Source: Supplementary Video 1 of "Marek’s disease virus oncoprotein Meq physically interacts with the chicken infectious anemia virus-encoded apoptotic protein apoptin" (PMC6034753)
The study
The authors examine two viral proteins of chickens, Meq from Marek's disease virus and apoptin (VP3) from chicken anaemia virus. They test whether the proteins associate in cells and how each, alone or together, affects cell death.

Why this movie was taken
It is one of six conditions in a live apoptosis assay (apoptin, Meq, both together, and three controls). This one should be DF-1 cells, an immortalised chicken embryo fibroblast line, transfected with apoptin plasmid alone; it could be another condition. Cells were seeded at 5000 per well in a 96-well plate and left overnight before the caspase 3/7 reagent was added. Single panel: grey is phase contrast; green objects are cells with caspase 3/7 reagent signal, counted as apoptotic. IncuCyte ZOOM, 10× objective, one image every 2 h, printed clock from day 0, 0:00 to day 3, 20:00 (92 h). Field 1.70 × 1.27 mm; scale bar 300 µm.

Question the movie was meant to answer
Does the number of caspase 3/7-positive cells change over the recording, and if so when, and what happens to the cell population?

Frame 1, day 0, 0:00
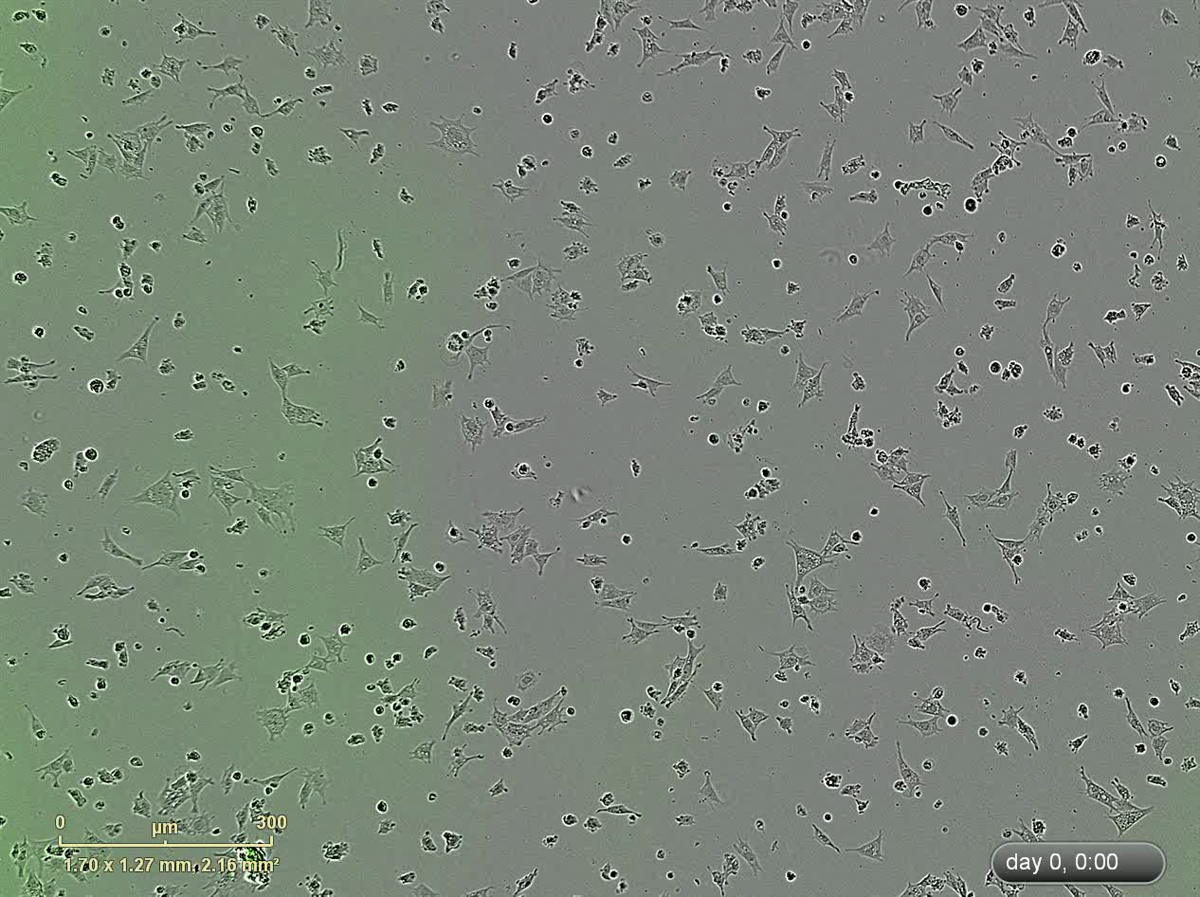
The culture is a sparse population of what should be DF-1 chicken fibroblasts transfected with apoptin; the list of supplementary videos supports this, though nothing in the frames confirms it. Healthy fibroblasts grip the substrate through adhesions, spread by actin-driven protrusion and divide to fill open space. In transformed chicken lymphoid cells, apoptin accumulates in the nucleus and triggers apoptosis (PMC5665943); in other tumour cells this is reported to run largely without p53, through mitochondria and caspases. Executioner caspases 3 and 7 then dismantle the cell; reagents of this type typically release a DNA-binding dye when cleaved, so signal in a cell reports that commitment. Because transient transfection usually reaches only some cells, the test is whether death outpaces the growth of the rest.

At this start, the population is mixed and far from confluent. Some cells have attached and spread into flat, angular or spindle shapes with thin processes, singly or in small groups. Many others are compact, round or knobbly, some clumped; they could be poorly attached, stressed by transfection, dividing or already dying, and shape alone cannot decide. No single cell carries distinct caspase 3/7 signal; only a dense clump near the lower-left edge has a faint fringe, and the broad haze on that side is uneven background. Because cells were cultured overnight before the reagent was added, the reagent may not yet be in the well, so this blank field is not proof that caspases are silent.

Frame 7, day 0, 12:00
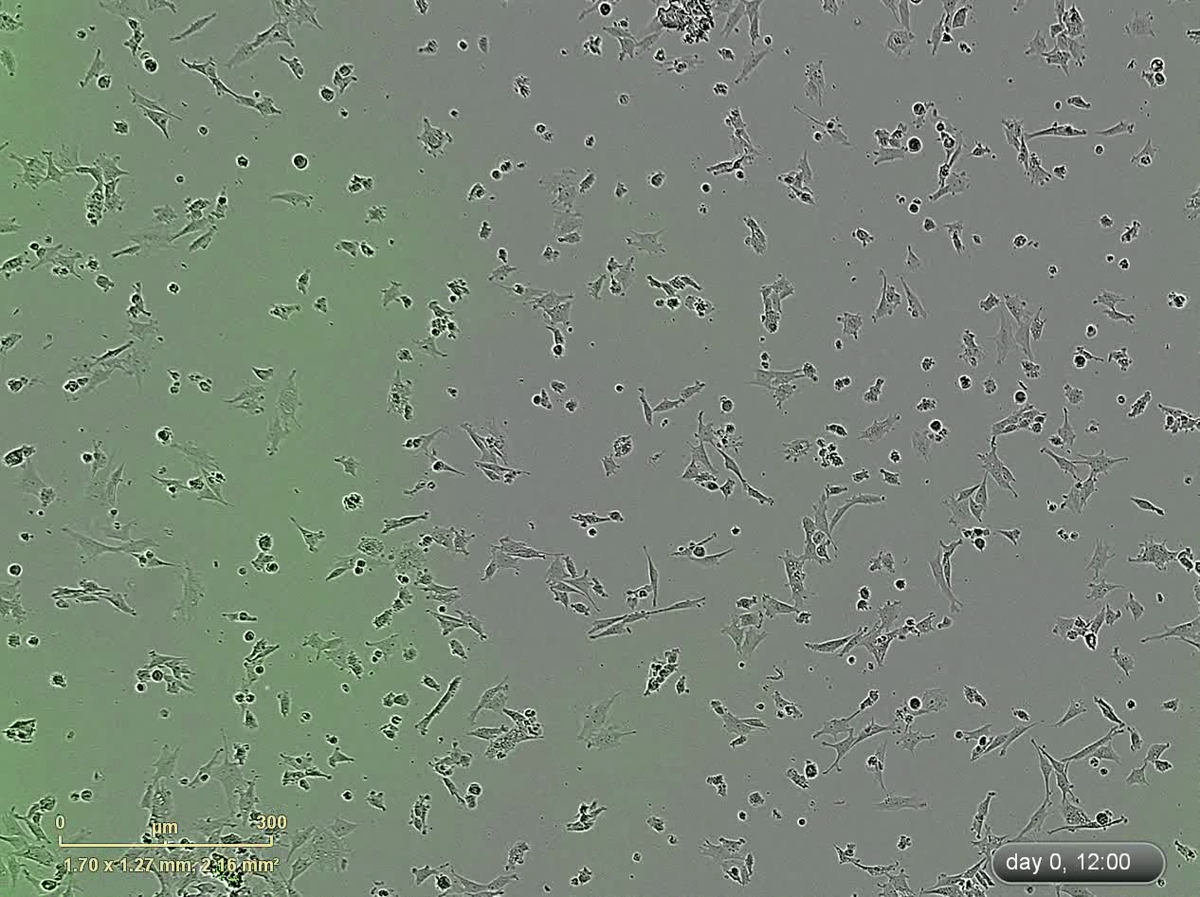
The fibroblasts are migrating and remodelling their shape, but the population is not yet growing. From one time point to the next, flat cells change outline, extend or withdraw processes and regroup. By 12 h more of them are long spindles or broad, thin sheets, some aligned in loose bundles. That probably reflects actin-driven protrusion with renewed adhesion, as cells recover from seeding and possibly transfection.

Growth and loss look roughly balanced: covered substrate stays near a third of the field and many compact, round or knobbly cells persist. Some may be rounding for division, but the persistent clusters more likely include stressed or poorly attached cells. Wells without plasmid gain ground over the same hours, so transfection probably delays growth here. A dense aggregate at the upper edge could be clumped cells or debris.

No cell shows caspase 3/7 signal. Because the reagent followed overnight culture and may not yet be present, this cannot tell living cells from cells that have already activated caspases; some of the compact cells could be dying unseen.

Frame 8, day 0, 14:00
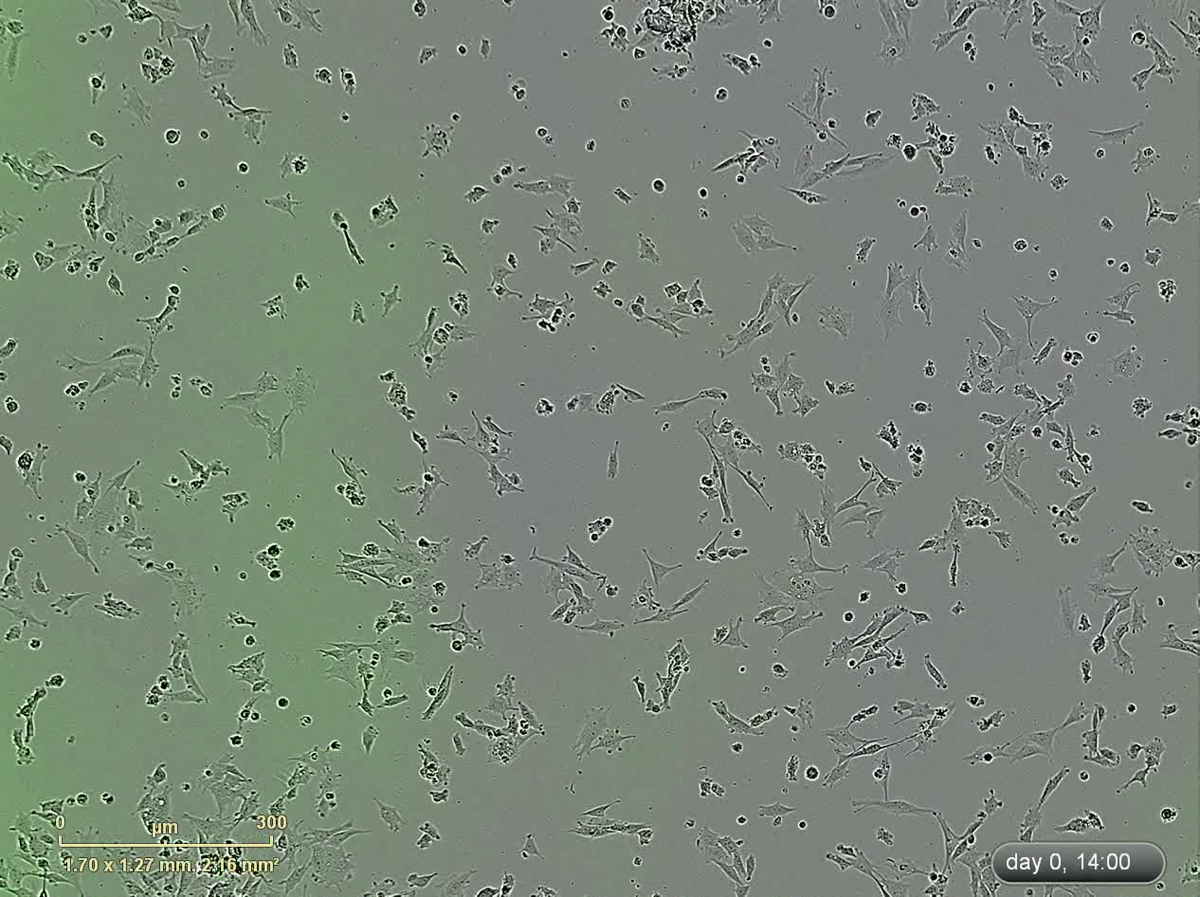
The attached fibroblasts keep crawling and regrouping, so their cytoskeleton and adhesions are working. Within 2 h, flat cells in the lower-left part of the culture gather into new groups: spindles converge over a thin, spread cell, and several angular cells form a small triangular patch. A loose bundle nearby draws into a shorter, denser clump, so retraction accompanies spreading. Turnover of protrusions and adhesions, driven by actin and myosin, probably underlies both.

Some round cells barely move while their neighbours rearrange, including a small cluster in this region. Mitotic rounding in cultured fibroblasts usually lasts about an hour or less, so those that stay round are more likely poorly attached, stressed or already dead than dividing.

Caspase 3/7 signal still does not rise above the haze in any cell. No cell has yet shown that the reagent is present and working, so the round cells may be dying without being reported. Coverage creeps up only slightly, so net growth is not yet evident.

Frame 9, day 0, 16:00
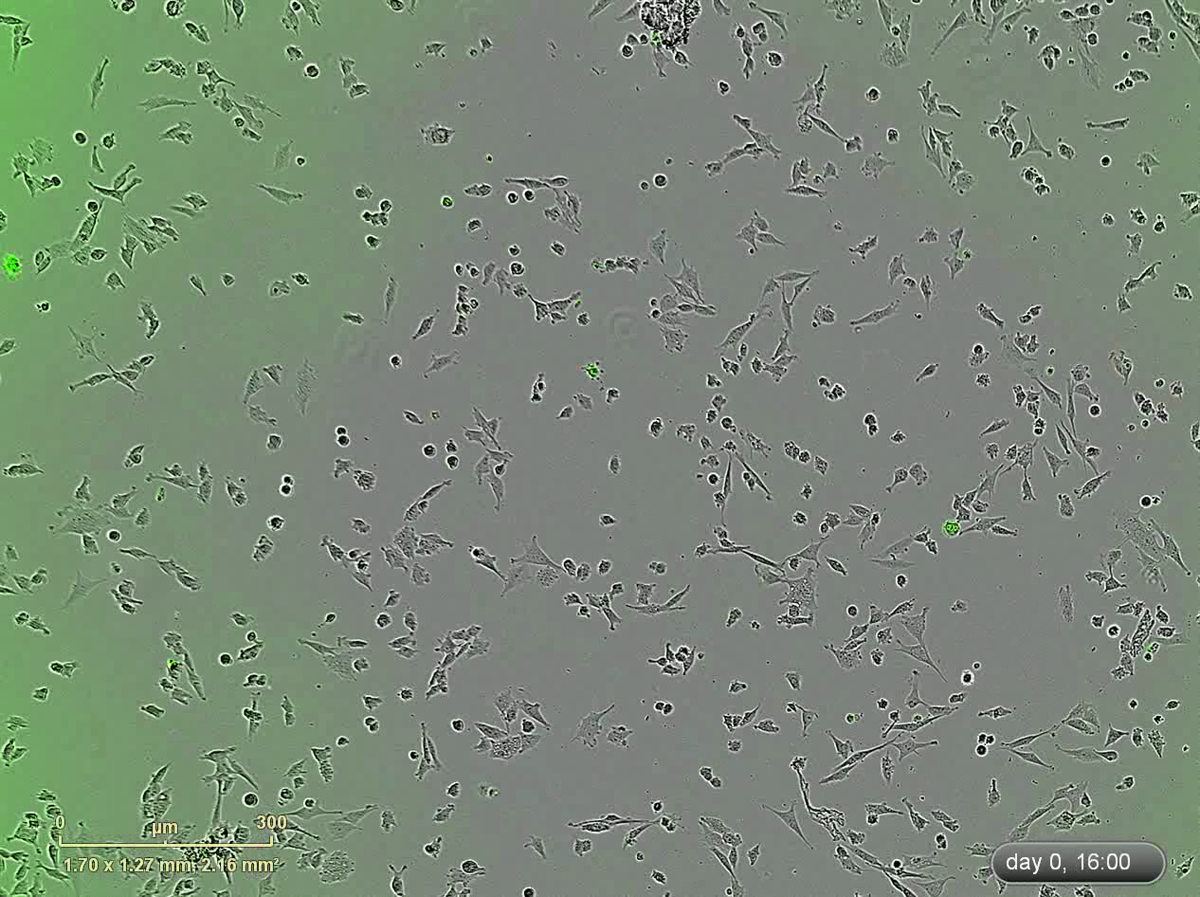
Caspase 3/7 signal appears in a small minority of cells, but this is probably when the reagent reaches the culture, not when death begins. The diffuse background roughly doubles at the same time point. The same step occurs at this hour in every companion well that shows caspase signal, but not in the signal-free negative control. With reagent added after overnight culture, cells that had already activated caspases could now become visible for the first time.

Three compact, ragged cells carry strong signal (one at the left edge, one mid-culture, one beside a group to the right), and several others are weakly positive, including a round cell. Their lobed outlines fit caspase-driven blebbing and shrinkage. Apoptin is one possible cause, but transfection stress could do the same.

Most of the several hundred cells remain negative. The spread fibroblasts have contracted slightly: the triangular patch has loosened, clusters have dispersed into more single cells, and covered area dips. The same dip occurs in all wells, including the negative control, so cooling or fluid movement during reagent addition probably caused it.

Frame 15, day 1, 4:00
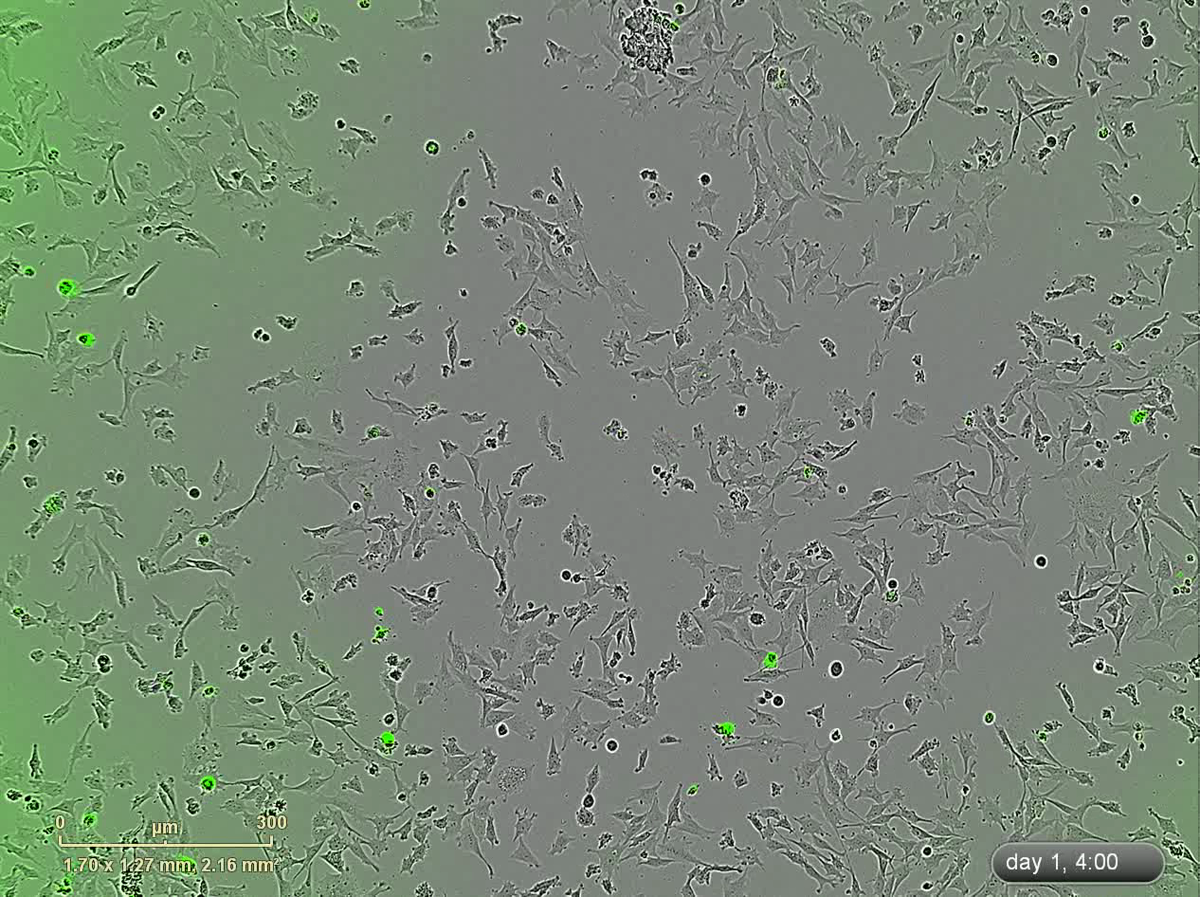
Executioner caspase activation is now seen in more fibroblasts, while the surviving population grows faster than it dies. Caspase 3/7 signal stays scattered and low until about day 0, 22:00, then climbs. By day 1, 4:00 seven to ten cells are strongly positive, with about twenty weaker ones. Because the number keeps rising long after the signal first appeared, new cells must be entering death, whatever had accumulated before. Positive cells are mostly round or ragged beside spread negative neighbours, as expected if each cell dies on its own schedule. Two near the left edge seem to keep their signal for about 4 h, so a count at any one time mixes new and older deaths.

Meanwhile the negative fibroblasts have covered much more substrate, from about a third to over half of the field, as angular cells and spindles in loose networks. Cell number also rises, by roughly half, so division has probably resumed alongside spreading, though 2 h sampling rarely catches it.

Perhaps only a few cells express enough apoptin to die. However, the transfection control has at least as many bright cells now, so transfection stress or background death could explain all of them.

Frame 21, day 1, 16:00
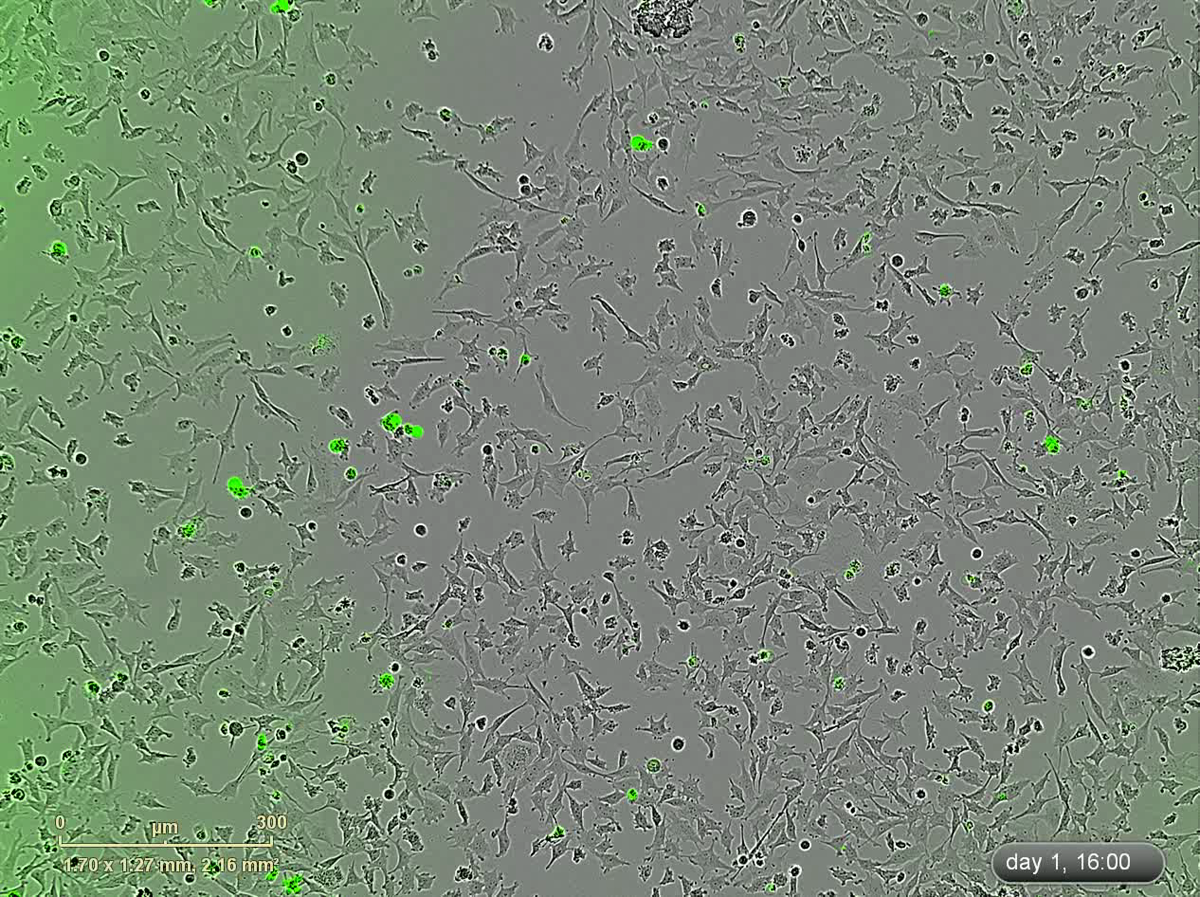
Apoptosis now runs as a rising turnover inside an expanding population: fibroblasts keep entering executioner caspase activation one by one while the negative majority fills more of the substrate. Strongly positive cells roughly double, from about seven to about fifteen, after a dip around 8:00. Counting weak ones, positives go from about 30 to about 50, while cells increase by only about a quarter, so the dying fraction has grown somewhat.

Individual deaths show how cells break down. Left of centre, a pair of adjoining cells swells into smooth, bright caspase 3/7-positive discs by 10:00, then dims into a smaller, granular remnant by 16:00 as new positives appear nearby. Fragmentation, loss of DNA and leaking membranes probably fade the signal. Higher up, weakly positive granules appear over a thin, spread cell at 12:00 and remain at 16:00, so dim remains can outlast the bright stage. They may lie on the cell or inside it.

Survivors stay spread and migratory, and small round cells among them probably include some in mitosis. The transfection control shows at least as many bright deaths at this stage, so apoptin need not be the cause yet.

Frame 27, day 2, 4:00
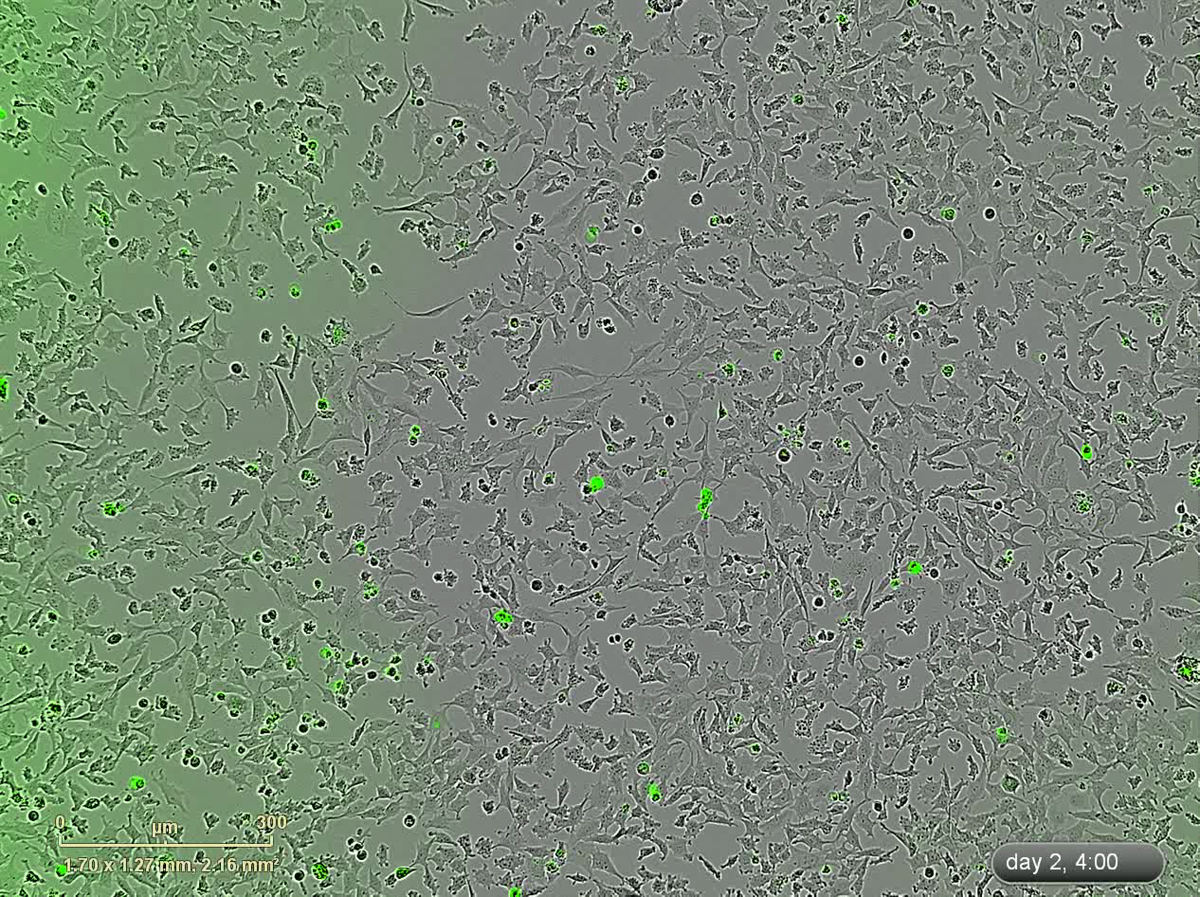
Apoptosis surges and subsides while the fibroblast population keeps growing. Strongly caspase 3/7-positive cells climb from about fifteen to roughly twenty-five at day 1, 22:00, fall to about ten by day 2, 2:00 and recover to about fifteen by 4:00. Weak, granular positives hardly fall, so the total rises from about 50 to 85, around 7% of cells. Dim remains are therefore accumulating, and the positive share has not been diluted by growth.

Negative cells crowd into most of the former gaps, leaving the upper left the most open, and the stretched networks give way to shorter, angular, closely spaced cells. Cell number gains roughly a sixth, probably by division, with some round cells likely in mitosis.

Signal lifetime varies widely. In the lower left, a bright pair at day 2, 2:00 is reduced to weak granules by 4:00, while a ragged cell nearby appears to stay positive for about 6 h. The weak granules over a thin, spread cell in the left part of the culture persist throughout.

The transfection control surges similarly at day 1, 22:00, so plasmid delivery itself may contribute, and untransfected or low-expressing cells are probably outgrowing the victims.

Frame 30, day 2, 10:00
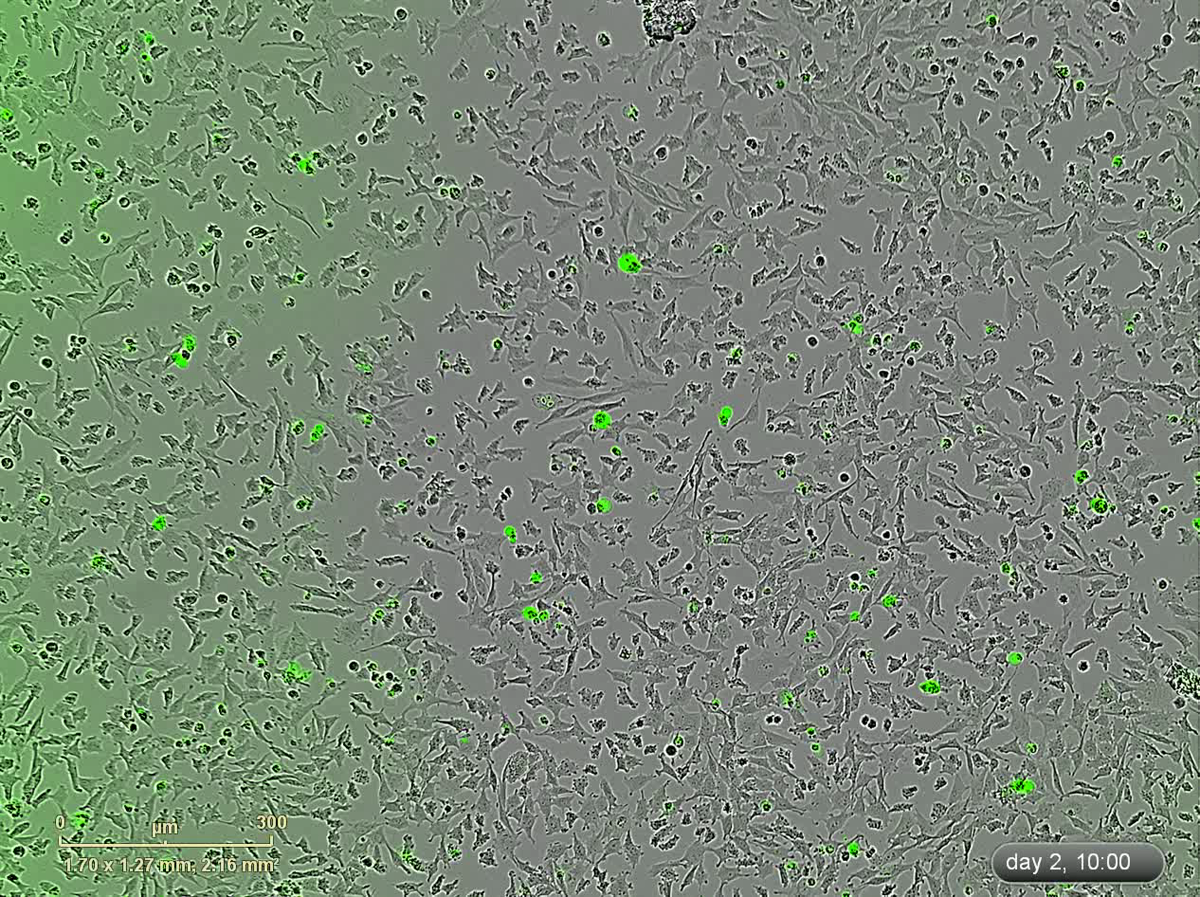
Apoptosis picks up clearly while the fibroblast layer stops gaining ground. Strongly caspase 3/7-positive cells go from about fifteen to about twenty at 6:00, then reach twenty-five to thirty by 8:00 and hold there at 10:00. The positives remain scattered, so this looks like more individual entries rather than a wave passing between neighbours. In the transfection control, bright deaths are instead lower than on day 1, so this late rise may reflect plasmid expression, perhaps of apoptin.

Persistence also feeds the count. A compact positive cell near the centre appears to keep its signal throughout these 6 h, whereas a bright group in the lower-left region at 8:00 is mostly weak granules by 10:00, as expected if dying cells fragment and lose labelled DNA at different rates.

Most fibroblasts stay negative and attached, still forming and dissolving spindle bundles, but gaps persist and many cells look shorter and more separate. Covered area peaks around 8:00 and cell number is flat, so division now only offsets loss or has slowed. Crowding, nutrient depletion or continuing apoptin toxicity could each contribute.

